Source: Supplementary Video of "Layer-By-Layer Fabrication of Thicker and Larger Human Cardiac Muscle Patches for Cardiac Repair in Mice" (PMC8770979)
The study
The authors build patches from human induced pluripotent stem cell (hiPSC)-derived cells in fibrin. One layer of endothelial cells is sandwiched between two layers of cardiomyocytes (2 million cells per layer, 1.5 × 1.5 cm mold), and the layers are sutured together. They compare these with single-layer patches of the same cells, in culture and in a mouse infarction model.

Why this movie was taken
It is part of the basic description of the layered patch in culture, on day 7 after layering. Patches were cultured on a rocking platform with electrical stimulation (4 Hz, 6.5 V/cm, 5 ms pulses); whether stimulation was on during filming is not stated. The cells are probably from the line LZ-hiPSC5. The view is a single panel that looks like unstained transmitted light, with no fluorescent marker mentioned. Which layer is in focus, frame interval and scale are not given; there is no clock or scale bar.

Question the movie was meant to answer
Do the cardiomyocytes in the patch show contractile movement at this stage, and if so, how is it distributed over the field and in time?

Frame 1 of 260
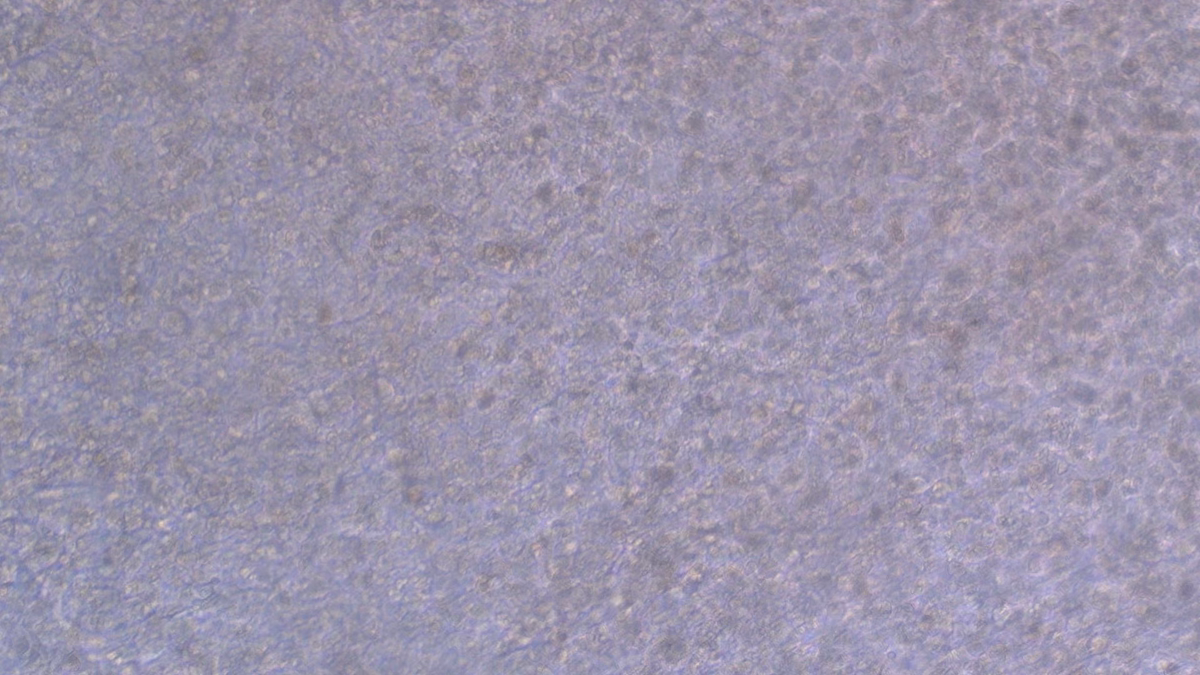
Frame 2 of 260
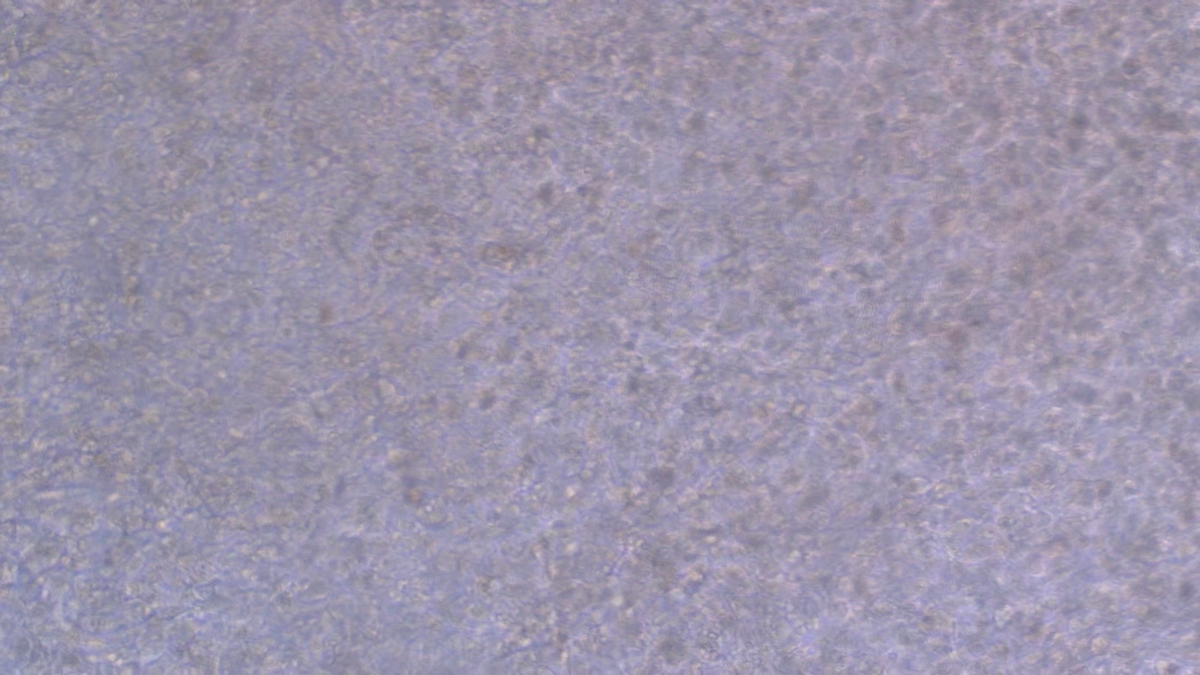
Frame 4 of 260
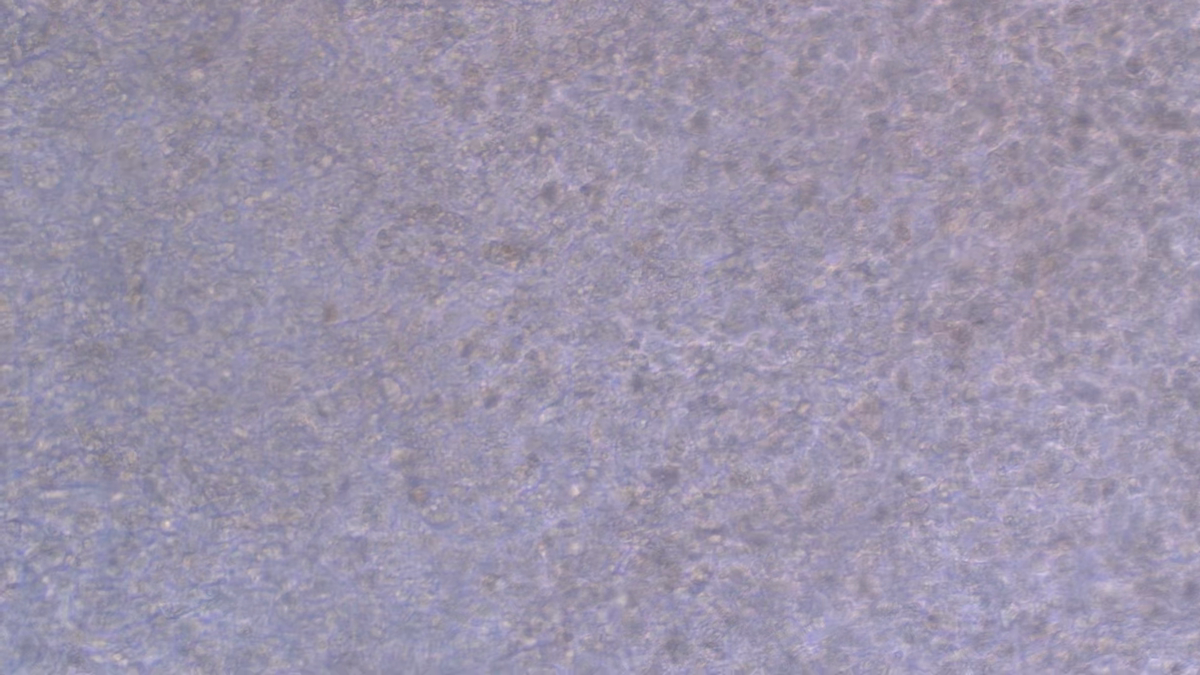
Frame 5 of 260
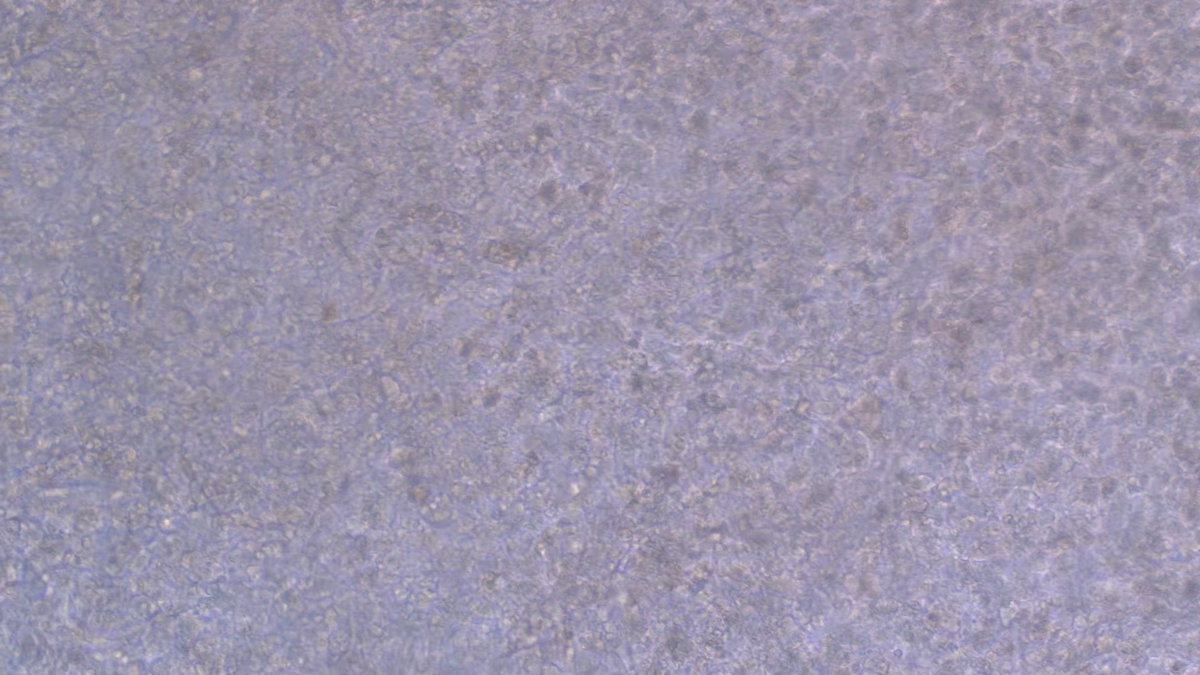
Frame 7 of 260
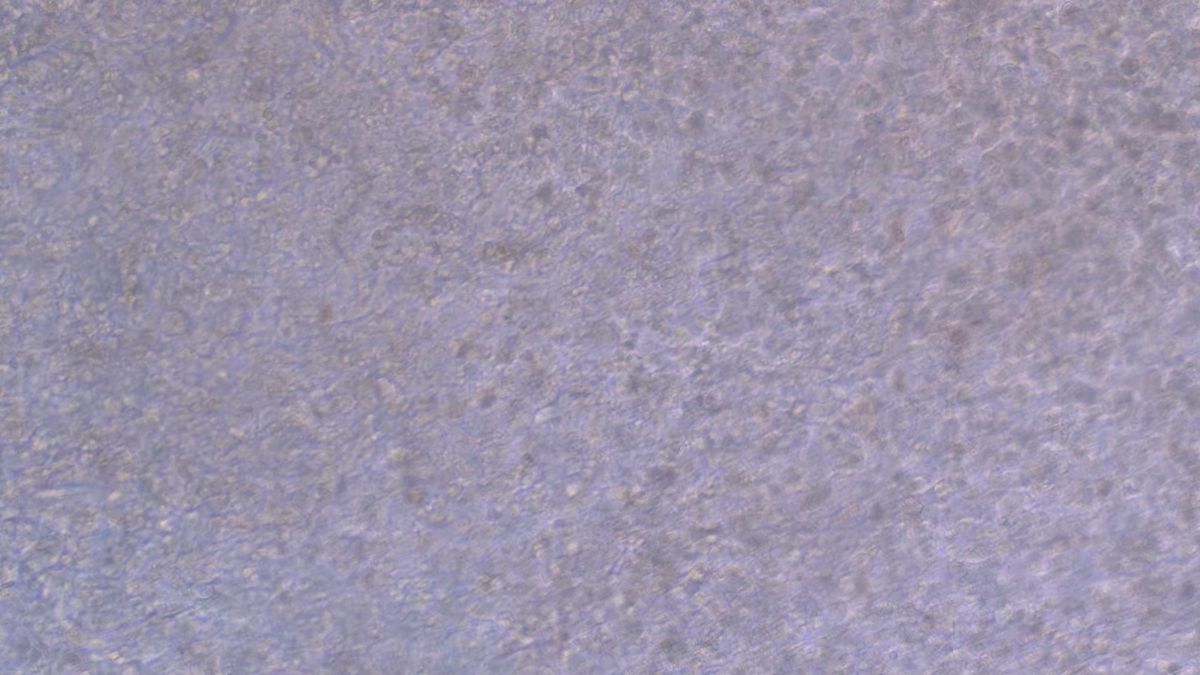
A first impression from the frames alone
Rhythm repeats four cycles per about 25 frames, as one-to-one following of the 4 Hz culture pacing would if playback is 25 frames per second. Seen: about 41 cycles of 6.26 frames with no missed beat or accumulated drift. Inference: at 25 frames per second this is 4.0 Hz, the stimulator setting. That points to an external clock, with one-to-one pacing the biologically interesting reading. Such fast following would leave little time for calcium removal and could explain the missing diastolic rest. The rate alone does not show that cells respond: a stimulus-linked mechanical disturbance or vibration would be as regular, and re-entry is also possible.

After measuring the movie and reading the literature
Steady patch rhythm near 4 Hz, cause unproven
The whole picture of this heart patch slides around a tiny ellipse in a very steady rhythm that would be close to the 4 Hz stimulator at ordinary playback speeds, but missing frames, the lack of local squeezing and unexplained smear mean the movie cannot tell paced beating from mechanical shaking.

What is missing comes first: the movie has no timestamps, stimulator log, unstimulated clip or cell-free control. The claim of one-to-one pacing needs all of these, and none can be run here.

The rhythm itself is real. In this one movie all 36 of 36 blocks share the same frequency, 0.1597 cycles per file frame, for about 41 cycles without drift. At 25 frames per second that is 3.99 Hz, so the first reader's arithmetic holds.

The time base is weaker than it looked. Steps between frames are bimodal, best explained by about 54 dropped source frames out of 314. On the recovered clock the rate is 3.96 Hz for a 30 fps camera, 3.30 Hz for 25 and 1.98 Hz for 15. Being close to 4 Hz favours pacing but does not prove it; an exact lock would need a camera near 30.3 fps.

The motion is unusual for muscle. After allowing for a delay that runs down the camera rows, 98.6% of it is the whole view translating around an ellipse, with areal strain near 0.1%. The waveform is almost a pure sinusoid: second harmonic 3-5%, against 51% for a simulated pulse. A 1% local contraction would have been detected. A tethered patch pulled by contraction outside the view could still move like this, so rigidity does not exclude beating.

Blur first suggested fast vibration aliased by the camera. In 45 of 45 tiles the horizontal smear needs more than one frame of exposure. Further tests went against that reading. Slow motion passed through frame averaging or recursive denoising gives similar horizontal smear, and the denoising simulation also matches the phase difference between fine and coarse detail better than the alias simulation. Vertical smear fits ordinary slow motion. Row delays at half, one and two times the rhythm scale roughly with frequency, which again suits slow motion. No model fits both directions, and all leave most spectral variance unexplained.

I therefore put paced contraction at about 40%, aliased vibration 25%, slow mechanical sway 20%, spontaneous or re-entrant beating 10%. A small half-frequency component is seen; whether it is beat alternation or a mechanical subharmonic is untested.

The paper reports synchronized beating and a 4 Hz setting, but I found no rate or trace. Human cardiac rings reach 4 Hz by re-entry (PMC7070090) and patches can be overdriven (PMC5705709), so 4 Hz following here would be a new case of a known kind.

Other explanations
1. Fast vibration aliased by the frame rate: about 25%. For: 45 of 45 tiles need over one frame of exposure; alias models beat unfiltered slow motion in 500 of 500 bootstraps; codec tests did not create the blur. Against: slow motion plus temporal filtering does as well or better. A 2-frame mean or a recursive filter gives x ratios of 0.34 and 0.26 at 0.138 cycles/px (real 0.35), and the 0.35 filter gives fine-minus-coarse phase shifts of -0.19 (y), 0.06 (x), near the real -0.20, 0.10, where the first-alias simulation gives -0.08, 0.03; y blur fits unfiltered slow motion (0.96 vs 0.93 at 0.138) and not the alias (0.71). Row-phase scaling also excludes odd alias orders.
2. Slow mechanical sway at the apparent rate, including stimulus-linked disturbance: about 20%. For: rigid, harmonic-free ellipse. Against: the authors report beating; no source identified; the 45 rpm rocker is 0.75 Hz (inference).
3. Spontaneous or re-entrant beating whose rate is misjudged because fps is unknown: about 10%. Same rigidity objection; steadiness is unusual for spontaneous beating (established knowledge).
4. Tissue wave rather than camera readout as the cause of the row delay: about 5%. Front parallel to sensor rows in both components argues against.
A small true deformation may accompany any of these: dUy/dy 1e-3 and within-row residual 0.14 px; tilt or blur bias not excluded.

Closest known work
Nearest opened: PMC7070090. hiPSC-CM rings beat at about 2-4 Hz by re-entry, with calcium imaging and no long rest. Same: cell type, comparable rate. Differs: measured excitation, known time base, no external pacing.
PMC5705709 (opened): cardiopatches on a rocker, including 15 x 15 mm, beat spontaneously at 30-60 bpm and can be overridden by faster pacing. Same: patch format and pacing override. Differs: slower rate, single layer type.
PMC13289718 (opened): row-by-row capture distorts images in motion. Same: the imaging effect. Differs: not cardiac.
Abstract only: PMC13484016, optogenetic tachypacing of atrial tissue.
Left as new: at most, possible 4 Hz following in a three-layer patch, untested here.

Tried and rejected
My first version called the rhythm aliased vibration with the blur as decisive. Withdrawn: I had said recursive denoising could not give this blur, but a check measured it without correcting the filter's own lag. With the lag corrected it can.
Even frame clock and duplicated frames: rejected.
Independent extra rhythms at 0.051, 0.263, 0.371, 0.418 per frame: frame-skip sidebands, gone on the recovered clock.
Odd alias orders: disfavoured by row-phase scaling.
Filter acting on saved frames: x ratio is similar after single (0.38) and double (0.37) steps, so blur does not depend on the dropped frames.
Local contraction: a simulated 1% local contraction raises the residual to 0.246 px against 0.151 px real; smaller is not excluded.
Blur models explain little: R2 about 0.3 against a ceiling of 0.57, 0.22 per tile. No simulation matches x and y blur together.
Failed scripts: checks.

